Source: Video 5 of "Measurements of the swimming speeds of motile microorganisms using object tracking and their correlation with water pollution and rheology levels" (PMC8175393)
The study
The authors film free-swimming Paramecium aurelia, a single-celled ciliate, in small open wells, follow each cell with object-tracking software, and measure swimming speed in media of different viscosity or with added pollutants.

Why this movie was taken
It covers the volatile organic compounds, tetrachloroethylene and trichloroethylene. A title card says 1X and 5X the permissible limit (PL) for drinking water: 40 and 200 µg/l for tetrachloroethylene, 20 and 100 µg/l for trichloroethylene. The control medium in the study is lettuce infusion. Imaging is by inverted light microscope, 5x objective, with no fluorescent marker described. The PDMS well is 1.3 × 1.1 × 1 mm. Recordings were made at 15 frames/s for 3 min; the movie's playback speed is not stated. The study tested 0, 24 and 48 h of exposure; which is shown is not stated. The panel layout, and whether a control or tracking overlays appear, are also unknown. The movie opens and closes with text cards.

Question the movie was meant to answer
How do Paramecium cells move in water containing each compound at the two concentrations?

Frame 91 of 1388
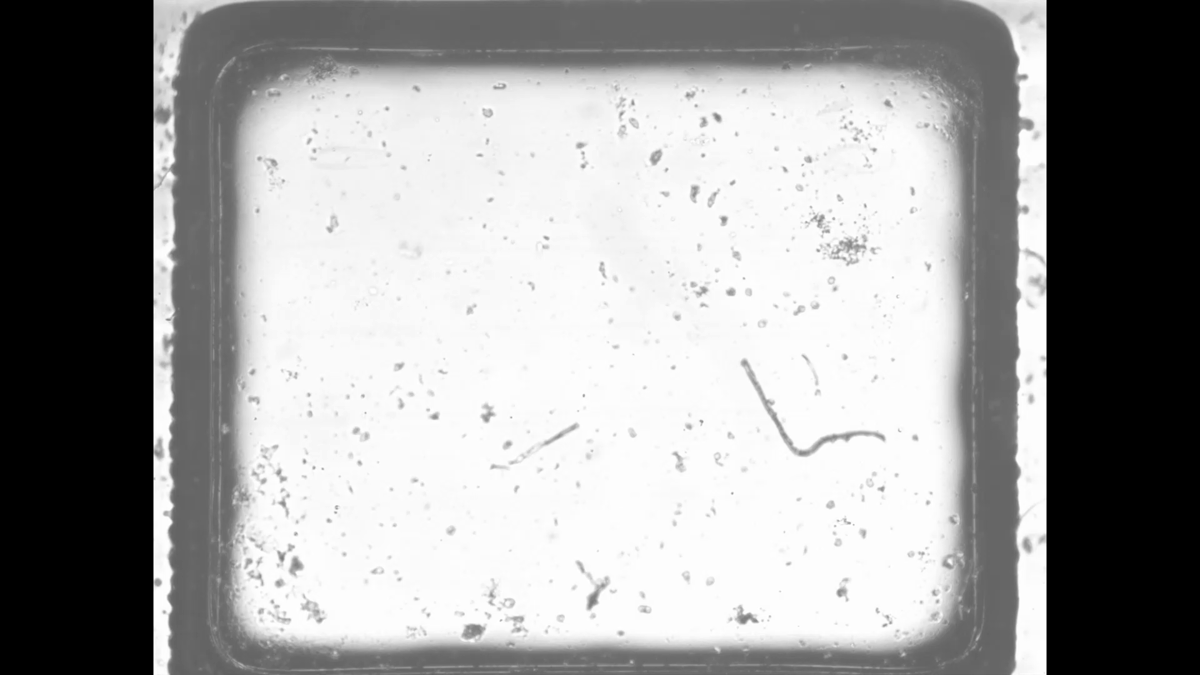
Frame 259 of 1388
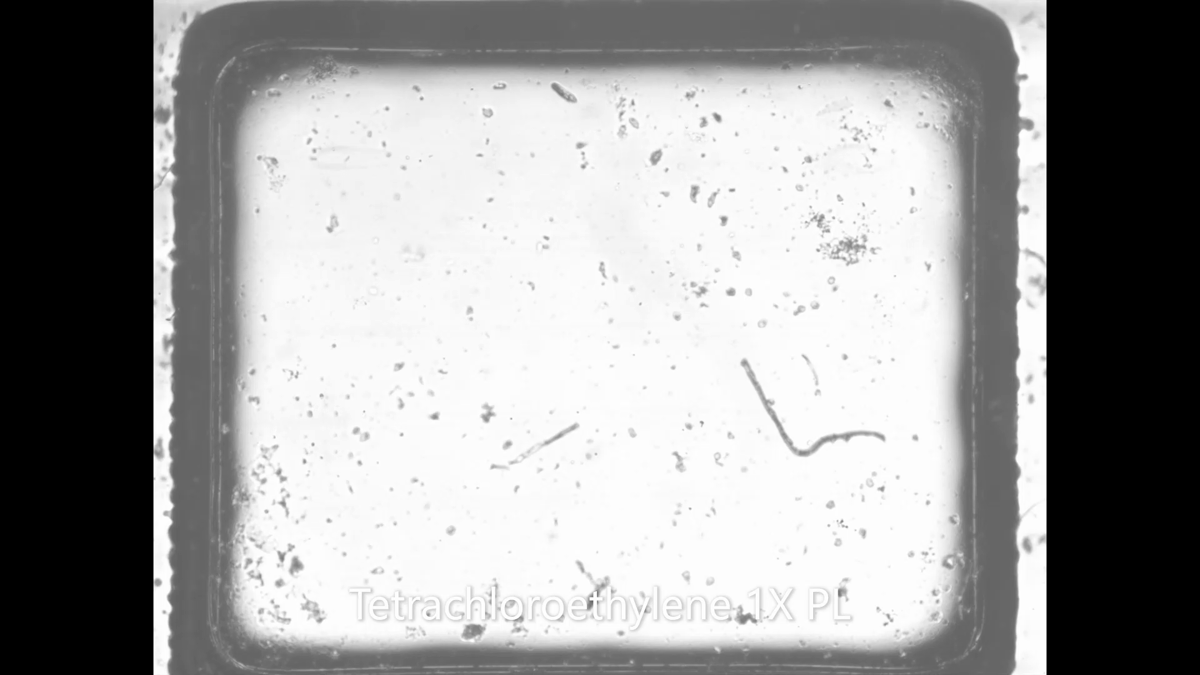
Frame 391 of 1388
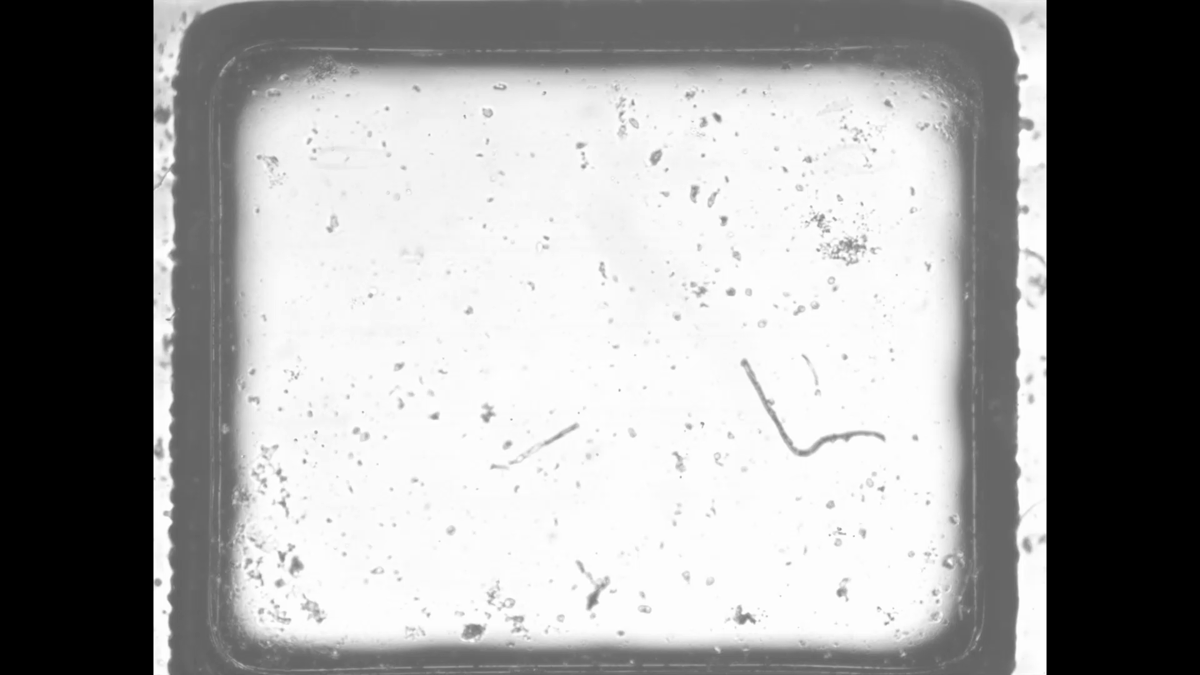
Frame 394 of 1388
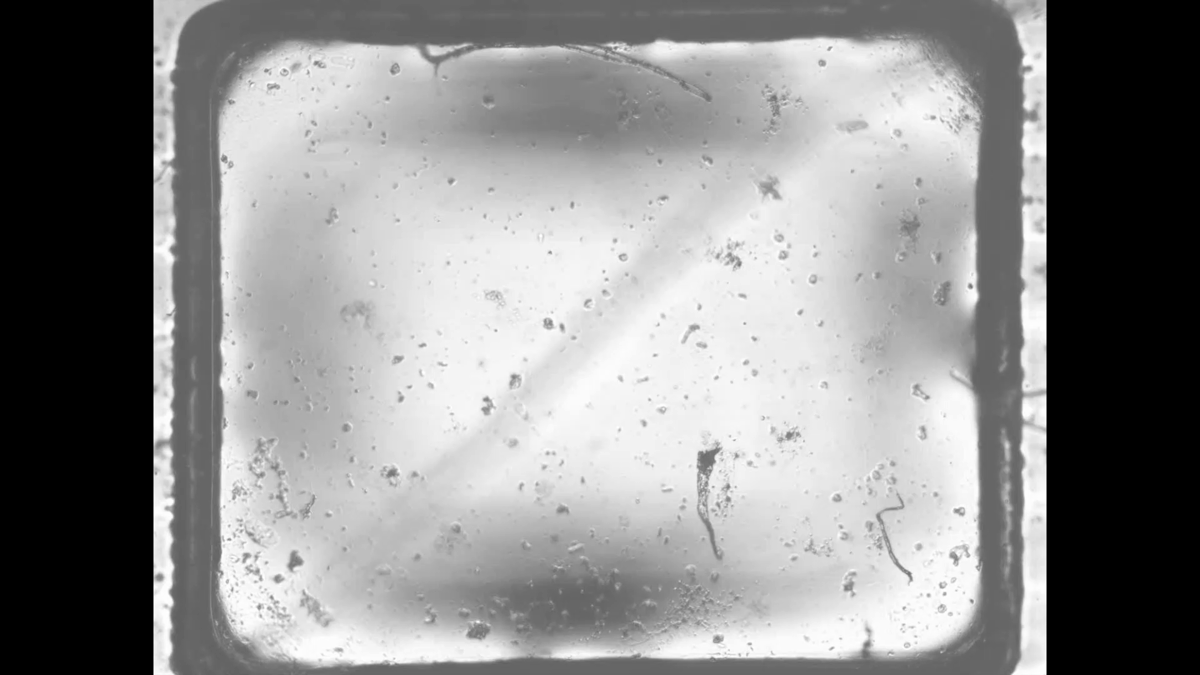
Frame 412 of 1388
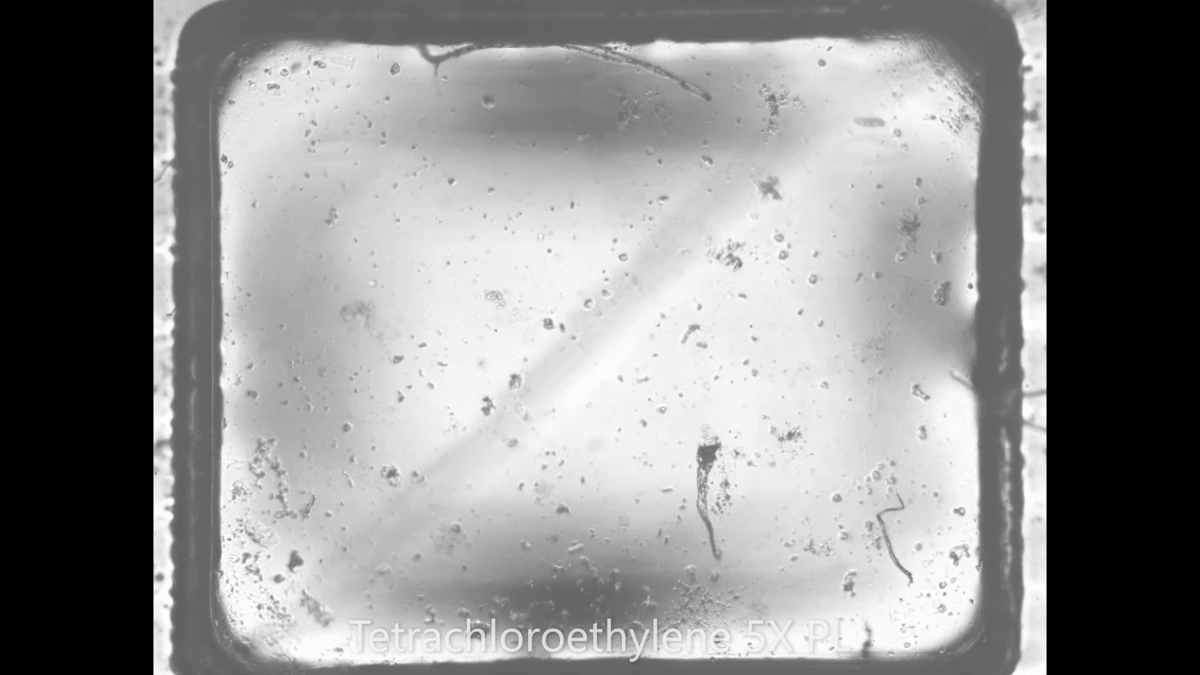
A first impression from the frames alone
Liquid surface or fill differs between the 1X and 5X recordings, in parallel with swimming speed. Both 1X wells (frames 91-391 and 704-982) show a bright, even floor framed by a thick dark wall band. Both 5X wells (394-679 and 1008-1294) show a greyer floor, broad inner shadows parallel to the walls and a thinner wall band. In an open well this probably reflects a different meniscus shape or fill height, though illumination or focus could contribute. The optical difference splits exactly along the dose line, as the speed difference does. A shallower layer or different focal plane would change surface drag, confinement, oxygen supply and the chance of picking a floor-browsing cell, so dose is confounded with liquid geometry. The notes mention a curved surface once but not this pattern.

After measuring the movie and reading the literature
Changing water surface shades the test wells
All five high-dose recordings and one of five low-dose recordings show a shadow that fades as filming goes on, probably because the open water surface is changing shape, and the evidence available argues weakly against this being why the high-dose cells swim slowly.

What could not be tested comes first. Liquid depth, filming order and fill volume are not available, no untreated well was filmed for the movies, and no clip passes from one optical state to the other. The cause below is inference.

Paramecium was filmed in an open well, so light crosses a free water surface. In Video 5 the first reader saw two bright 1X wells with thick dark rims and two 5X wells with broad inner shadows. That is confirmed: shadow 0.002 and 0.012 against 0.261 and 0.167. The visible cells move at about 3.6-4.1 px per frame at 1X and 0.4-0.7 at 5X, one cell per clip. These clips exaggerate the paper's 30-cell contrast, which is about 1.4-fold in distance at 0 h.

Across pollutant Videos 3-5 the shadow occurs in 5 of 5 recordings at 5X and 1 of 5 at 1X. The dose split is therefore strong but not exact: erythromycin 1X is shadowed (0.128).

Two observations point to the liquid. Matching floor marks recur at different doses, so the wells are one well or casts of one mould. And the image changes within clips: the shadow fades in 6 of 6 shadowed recordings, and the rim grows in 3 of 4 unshadowed ones. Methylcellulose clips drift much less. Water loss from a domed surface through flat to hollow would give both. Against this, bright width does not shrink in the shadowed clips, TCE 5X changes little, compression makes the trends stepwise, 3 of 5 pairs are softer at 5X so focus may contribute, and my ray sketch fits only in part. If the direction is right (65%), 5X wells were fuller, opposite to a shallower layer.

Does this surface make cells slow? Weakly, no. The one shadowed 1X well has a fast cell (3.23 px per frame), while zinc 5X under a similar shadow has 0.24. The stricter tracker split the first track. Control cells keep a steady pace over three minutes and the plotted polluted paths show no shared drift, though their surface state is unknown. Earlier work found more turning, not lower speed, in thin films. One crossover clip cannot exclude a small effect.

The source paper's figures, supplements and Methods passages do not discuss the surface. The optics is the known meniscus effect. Verdict: observation confirmed, liquid-surface reading favoured, link to speed unsupported. It is a recording artefact worth a caution, not a biological finding.

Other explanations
1) Surface or fill alone makes cells slow: 7%. For: 5 of 5 5X clips are shadowed and slow. Against: 1 of 1 shadowed 1X clip (Ery 1X, shadow 0.128) has a fast cell, 3.23 px/frame in one track (3.37 then 1.14 when the stricter filter splits and partly mistracks it), while Zn 5X (0.113) has 0.24. Also SFig 3B: 30 control cells keep a nearly constant pace for 3 min (mean fit R2 0.9999), and SFig 4 paths do not show a common speed change, although fill states there are unknown.
2) Focal plane: 8%. Fine floor contrast overlaps (PCE 0.087 v 0.082; Ery 0.094 v 0.100), but is lower at 5X for Zn (0.098 v 0.071), Cu (0.079 v 0.062) and TCE (0.086 v 0.058): 3 of 5 pairs softer at 5X. Focus may contribute there; it does not readily give fading mid-side lobes.
3) Lamp or exposure: explains part of absolute grey, not lobes; Cu 5X has centre 250 and a strong shadow.
4) Pollutant changing surface tension: <3%, inference; same shape with metals, an antibiotic and solvents at trace dose.
5) Filming order or fill volume that happened to track dose: likely route to the split, untestable.

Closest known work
Nearest: PMC10082838 (opened), curved liquid in culture wells refracts light and spoils imaging near the edge. Same physics; phase contrast in cylindrical plates, no within-clip change or dose imbalance.
PMC4541324 (opened): Paramecium in 76-508 µm films between slides meander and turn more in thin films, with 2D speed not lowered. Bears on the proposed consequence; no open surface.
PMC7907087 (opened): volatile chemicals are lost from well plates; cover and volume matter. No swimming.
PMC11972447, PMC5658432: search openings only, meniscus correction and drops drying on PDMS.
What is left as new is only a caution about these recordings.

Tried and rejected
Top-wall shadow index failed where debris or label broke edge finding (Ery 5X, PCE 5X). Loose tracking gave many false debris tracks in Ery 1X, Ery 5X and PCE 5X; the stricter filter still left false tracks there, so Ery cells were checked by eye. Extrapolating fading to zero gave 950-10,200 movie frames; not used, as playback speed and linearity are unknown. My statement in a first draft that Video 2 has no flank shadows was too strong (0.5% MC 0.068). Fisher test 5/5 v 1/5 gives about p 0.048 two-sided by hand, but recordings share wells and probably sessions, so it is not valid as an independent test.

